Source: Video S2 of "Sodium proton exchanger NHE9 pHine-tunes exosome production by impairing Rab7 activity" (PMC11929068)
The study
The authors change the level of NHE9, an exchanger on the endosomal membrane that moves protons out of endosomes in exchange for sodium or potassium, in cultured cells, and test what this does to endosomal pH, to the trafficking of multivesicular endosomes (MVEs) and to exosome release.

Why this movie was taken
It is the NHE9+ (stably overexpressing NHE9) member of a pair; Video S1 shows control HEK293T cells. Living cells transfected with CD63-pHluorin, a pH-sensitive fluorescent reporter on the tetraspanin CD63, were imaged by total internal reflection fluorescence (TIRF) microscopy, which shows only the part of the cell close to the coverslip. The reporter is quenched in the acidic lumen of MVEs and brightens quickly when an MVE fuses with the plasma membrane and its lumen is neutralised. Single greyscale panel, with no label, clock or scale bar in the frames supplied. Frame interval, total duration and scale are not stated; about half of the 675 frames are duplicates.

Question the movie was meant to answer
In a cell overexpressing NHE9, where, how often and how brightly do CD63-pHluorin signals suggesting MVE fusion with the plasma membrane appear, for comparison with control cells?

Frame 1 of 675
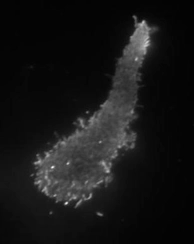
A single HEK293T-type cell overexpressing NHE9 adheres to the coverslip, and TIRF reports on its ventral membrane and the thin layer of cytoplasm just above it. CD63 is sorted into multivesicular endosomes and their intraluminal vesicles, and its pHluorin tag faces the lumen, where acid quenches it. When an MVE docks and fuses with the plasma membrane, protons escape through the pore, the tag brightens abruptly, and the intraluminal vesicles are released as exosomes. NHE9 moves protons out of endosomes, so the experiment asks whether raising its level changes how often, where and how brightly such fusions appear.

At present the cell is elongated, with a broad end and a narrow arm, and short filopodia or retraction fibres fringe its edge. CD63-pHluorin already at the neutral cell surface probably gives the even glow, and it looks stronger where membrane folds or projects at the margins. Against it stand a few compact puncta, about three under the broad body and one in the arm. These could be recent fusion sites or exosomes held at the surface, but also endosomes that NHE9 has made less acidic, and therefore less quenched, before any fusion. One frame cannot separate these; sudden onset and subsequent spread or persistence will help.

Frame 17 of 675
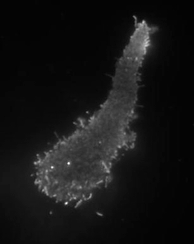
One CD63-rich compartment under the broad body has become the cell's brightest ventral punctum: it brightens over roughly the first eight frames, then holds at a plateau without moving or shedding a visible halo. Its neighbour toward the broad end does not brighten, so a focus change alone is unlikely. This fits an MVE that fused around the start of the movie, with its lumen neutralising and CD63-bearing intraluminal vesicles staying clustered at the site. The climb is gradual and starts from an already visible spot, however, so a partly de-acidified endosome, perhaps because of NHE9, moving closer to the coverslip is also possible.

The third body punctum, nearer the arm, fades in place, through CD63 dispersal, retreat from the membrane, re-acidification or bleaching. In the arm, a few faint puncta emerge beside the original one, which dims; they are candidates for further MVE arrivals or fusions, but too weak to call.

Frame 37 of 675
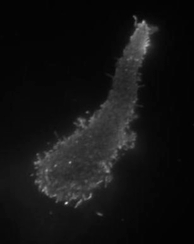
The two bright CD63 compartments under the broad body now lose signal without any visible spread of CD63 into the surrounding membrane. The one nearer the broad end stays put and bright at first, then stretches, shifts toward its neighbour and dims sharply over the last few frames. The brighter one creeps slightly in the same direction and fades late in the interval. The spot at the cell's lower margin stays bright, so bleaching or defocus of the whole cell is an unlikely cause.

Directed movement with dimming suggests still-intact endosomes, perhaps less acidic because of NHE9, being carried along the cortex and out of the thin TIRF layer, or re-acidifying. This weakens my earlier suggestion of a fusion with exosomes held at the site, although drifting exosomes beneath the cell or endocytic retrieval of CD63 remain possible.

The fading punctum nearer the arm is gone. Other faint body puncta come and go, but none brightens enough to call a fusion.

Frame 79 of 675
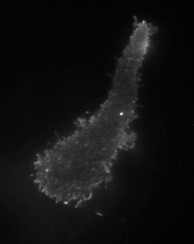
An MVE has very probably just fused with the plasma membrane where the broad body narrows into the arm. A compact CD63-pHluorin spot, now the brightest in the cell, appears at full strength in frame 79 at a site with no distinct punctum in frame 78. So steep an onset fits a quenched, acidic lumen neutralising as a fusion pore opens, and is the strongest fusion candidate so far. It also suggests that at least some MVEs stay acidic enough to be quenched despite extra NHE9. Rapid arrival of an already de-acidified endosome remains possible; later spread or persistence of CD63 will help, since no halo is visible yet.

The two earlier body puncta fade from frame 41 without flashing. The one nearer the broad end keeps moving as a faint spot until about frame 53, further support for an intact endosome carried along the cortex. Near the edge of the broad end, another CD63 spot brightens in place from about frame 51, holds until about 71, then fades. That slow rise from a visible spot fits changing lumenal pH or distance from the coverslip better than abrupt fusion. The lower-margin spot dims only as fast as the whole cell, so bleaching accounts for it.

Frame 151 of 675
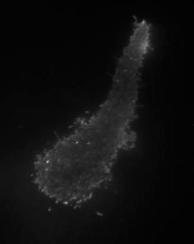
The MVE at the base of the arm delivers its CD63 into the plasma membrane: over about ten frames the compact spot dims roughly eightfold and spreads into a patch some two and a half times wider, which lingers faintly until about frame 100. Most of the excess light is still there as it spreads, so CD63 is diffusing away in the membrane rather than an intact endosome retreating or re-acidifying. This makes fusion the best reading. The spread reports CD63 from the limiting membrane; whether exosomes left with it is not visible.

A second, weaker fusion follows farther along the arm at frame 103. It also appears between one sampled frame and the next and widens into a faint halo by about 113, so it is a separate event and not the first endosome relocating.

Under the broad body, CD63 compartments behave differently. One near the end's edge brightens progressively from a faint spot, while its neighbour dims by frame 151. A mid-body spot brightens between frames 115 and 127, then stays. In the arm, a narrow spot visible at 139–145 dims without spreading. These fit docked or travelling, partly de-acidified endosomes, perhaps an NHE9 effect. Opposite changes in neighbours argue against focus drift.

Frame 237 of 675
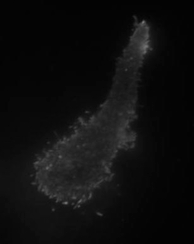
MVE fusions continue in this interval, clustered near the body–arm junction. At frame 185 a CD63-pHluorin spot appears at the base of the arm, very close to the fusion of frame 79, and by 187–189 has become a diffuse patch. Similar sudden spots appear inward of the concave notch at 203 and at the concave margin at 207, both widening as they dim. One on the ruffled fold at 221 is brief and less clear. Sudden dequenching followed by spread fits acidic lumens opening and CD63 diffusing into the surface; they are dimmer than the event at 79 even allowing for bleaching.

Other compartments behave as intact endosomes. In the arm, the narrow spot seen earlier rebrightens by 155–157, drifts along its axis and fades by about 179 without spreading. Near the edge of the broad end, two spots brighten by 165; one fades, and the survivor stretches and resolves into two. An endosome may be dividing or extending a tubule, but its vanished neighbour could also have moved alongside.

The mid-body pair draws together between 165 and 194, then fades, which favours carriage along the cortex over exosomes fixed at fusion sites. NHE9 could keep such endosomes visible, but only the control can test that. A modest spot inside the broad end by 237 is a weak candidate.

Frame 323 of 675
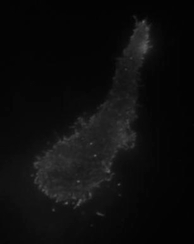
An MVE fuses beside the concave notch at frame 273, in the clearest fusion so far. CD63-pHluorin is absent at 271, reaches about seven times the mean cell signal at 273, then spreads over the next eight frames into a patch about three times wider while its total excess light hardly changes. That is what CD63 does when an acidic lumen neutralises and its limiting membrane merges with the surface; a retreating endosome would lose light instead. The site is very close to the weaker flash of frame 203. Two more fusions follow within a few frames, in the lower arm at 275 and at the concave margin at 279–281, the second almost exactly where one occurred at 207. A fourth, under the broad body at 307, also spreads and is gone by about 317.

Other signals behave as intact endosomes. A spot near the lower margin, visible from about 309, travels inward as a narrow spot to 323. Under the mid-body, one compartment brightens in place from 294 to 323, favouring a docked endosome losing acidity, and another becomes visible nearby at about 309–315 and stays. A spot at the junction at 309 fades slowly without widening. The older endosomes at the broad end are gone by 280.

CD63-positive particles just outside the cell could be released vesicles or shed membrane.

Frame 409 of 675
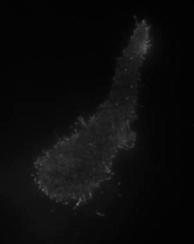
The CD63 compartments that stood out under the body lose signal in different ways, and none produces a convincing fusion. The one nearest the lower margin dims at frame 337, rebrightens at 352 as it shifts toward the cell edge, then stretches by 366 and is no longer distinct at that site by 380. Movement with recovering brightness, like its earlier inward travel, suggests an intact endosome carried along the cortex, its height or lumenal pH varying.

Of the mid-body pair, one dims by 337 and is gone by 352, while its neighbour persists in place and fades to a faint spot. Neither spreads as it fades, so endosome retreat or re-acidification is likelier than fusion. The longer-lived signal may be a docked, partly de-acidified endosome or retained exosomes. Brief blips in the upper arm at 347 and near the concave side at 351 also show no spread and are weak candidates.

In the arm, two older puncta persist and about three faint ones become distinct by 409. They may be new MVE arrivals or fusions, but sharper focus after a softer view at 380 could also reveal existing endosomes.

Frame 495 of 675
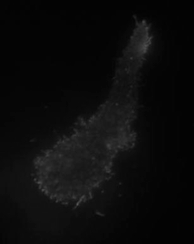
MVEs fuse in the densest run so far, at four sites. At frame 413 a CD63-pHluorin spot appears at the concave margin, absent at 411 and about eight times the mean cell signal, the brightest event yet relative to the cell. It stays compact while fading over some 24 frames, with only a weak halo. Exosomes held at the site, or slow escape of CD63 from a membrane fold, would explain this better than free spread.

At 461 another spot appears on the opposite margin of the junction, holds for a few frames, then widens and is gone by about 477. At 479, near the body's upper margin, and at 489, beside the concave notch, bright spots appear in one step and broaden within two to six frames into diffuse patches. The patch still visible at 495 is the tail of the 489 fusion, CD63 spreading through the membrane. The 489 event lies almost where fusions occurred at 203 and 273, which suggests that this membrane is used repeatedly.

Not every sudden spot spreads. One near the broad end from 467 to 475 stays narrow and then vanishes, as an intact endosome visiting the membrane would. A faint mid-body spot persists in place from about 438 to 495, as expected of a docked, partly de-acidified endosome or retained exosomes.

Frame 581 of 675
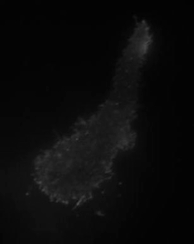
MVE fusions become sparser after the earlier run, with two clear cases. At frame 513 a CD63-pHluorin spot appears near the margin opposite the concave notch, close to the fusion of 461, and spreads over the next several frames. At 553 another appears in the upper mid-body, absent at 551; it stays compact for about two sampled frames, then widens more than twofold and is faint by 567. In both, the excess light persists as the spot broadens, so an acidic lumen neutralising and CD63 diffusing into the plasma membrane is much likelier than a brief endosome visit.

The diffuse patch beside the concave notch sinks to background by about 509, completing the spread of CD63 from the fusion there. The faint mid-body punctum is no longer distinct, so any docked endosome or retained exosomes there did not last. Small spots near the upper margin, one present from about 573, are weak new candidates.

Just outside the broad end, a CD63-positive particle appears by about 524–531 and stays nearly in place while its brightness varies. It is probably a vesicle or membrane fragment settling on the coverslip; its source cannot be traced.

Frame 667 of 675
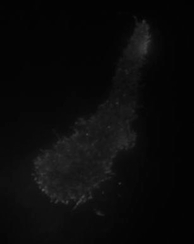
CD63 compartments end the movie mostly as small, dim, long-lived spots, with one fusion candidate late in the interval. In the mid-body a CD63-pHluorin spot is absent at frame 659, distinct at 661 and almost gone by 667. Its sudden onset fits an acidic lumen neutralising, but at this low signal any spread is uncertain, so a brief endosome visit remains possible.

Of the two weak candidates near the body's upper margin, one fades by frame 610. The other sharpens by 595 and then stays almost fixed through 667, as expected of a docked, partly de-acidified endosome or of exosomes retained after fusion; its persistence cannot tell these apart.

Farther toward the arm, a faint spot at 624 is distinct at 653, then appears dimmer and slightly displaced at 667. This favours a mobile intact endosome over a fixed fusion site, unless two compartments are involved. Tiny spots at 595, 610 and 653 in the broad end are brief, but coincide with crisper focus, so they are weak fusion candidates.

The particle outside the broad end dims by 610 and is gone by 667, so it had not stably settled as I suggested. Whether NHE9 explains the flashes and lingering spots requires the control cell.

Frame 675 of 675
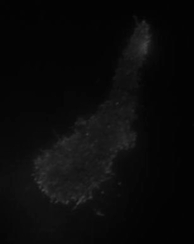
The CD63 compartments show no new MVE fusion before the movie ends. The long-lived spot near the body's upper margin stays in place and visible, as does another spot where the body meets the arm, so both remain candidates for docked, partly de-acidified endosomes or exosomes retained after fusion. The fainter spot between them holds its position while dimming, which gives no further support to my suggestion that it was a mobile endosome. The slight overall softening, shared by particles outside the cell, probably contributes to its fading.

Across the movie, this NHE9-overexpressing cell shows scattered, brief flashes consistent with acidic MVEs neutralising at the plasma membrane, several of them where the body meets the arm, alongside slower, lingering or moving signals that fit intact endosomes better. Whether NHE9 raises the frequency or brightness of either kind cannot be judged from this cell alone; it requires counts against control cells.

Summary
In this NHE9-overexpressing cell, CD63-pHluorin on multivesicular endosomes (MVEs) is quenched while the lumen is acidic and lights up if fusion opens it to neutral medium. The surface pool outlines the ventral membrane throughout. The cell hardly changes shape, so the main dynamics are in its CD63 compartments.

Early on (frames 1–65), bright body spots rise slowly, shift and fade, which fits intact, partly de-acidified endosomes. Abrupt flashes follow from 79 to 661, most of them spreading into the surrounding membrane as they dim. They come in bursts: 185–221, 273–307 and 413–513, with quiet stretches between, notably 323–409. Other compartments move, pair, rebrighten or linger without spreading. The surface glow bleaches to about a third, so later flashes look dimmer than they are.

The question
About 17 flashes are fusion candidates: 79, 103, 185, 203, 207, 221, 273, 275, 279, 307, 413, 461, 479, 489, 513, 553 and 661. Each rises within one or two sampled frames. About eleven lie near the body–arm junction, four farther into the body, two in the arm and none in the outer broad end. Relative to the cell, 413 and 273 are brightest, seven to eight times its mean.

The control movie gives only three such flashes over the same number of frames in the dimmer of its two cells, at 33, 489 and 569. Its brighter neighbour gives none, but its glow could hide them. One threshold applied to both gives about 23 sudden, spreading signals here against three, and the gap remains with absolute or relative brightness. This agrees with more frequent fusion when NHE9 is raised, but one cell per condition, with different surface brightness and unknown frame interval, cannot establish it. The brightest control flash is comparable in size to the strong ones here, so no effect on brightness is evident.

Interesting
Fusions recur at nearly the same spots: 203, 273 and 489; 79 and 185; 207 and 279; 461 and 513, each group within about 3% of the cell's length. Even scatter would give fewer such close pairs (about two expected, six found). Microtubule delivery or local docking proteins could mark these sites; mapping many cells, then depolymerising microtubules, would test it. In related NHE9+ cells, early endosomes are less acidic and move less persistently toward the cell centre (PMC11815683), so NHE9 might leave more endosomes near the surface.

Most flashes spread with much of their light conserved, showing CD63 from the limiting membrane entering the surface; 413 stays compact for some 24 frames. In HeLa cells, CD63-pHluorin bursts lasted about 107 s on average and were attributed to exosomes retained at the surface, whereas a membrane-deposited reporter lasted about 2 s (PMC5839777). The flashes here may therefore mix exosome release with fusion of other CD63 carriers such as lysosomes. A labelled exosome cargo and a real clock would separate these.

Some compartments fade and rebrighten without spreading (the arm at 139–177, the lower body at 337–353). Lumenal pH or height in the TIRF layer may vary; a pH-insensitive tag on the same CD63 would tell.

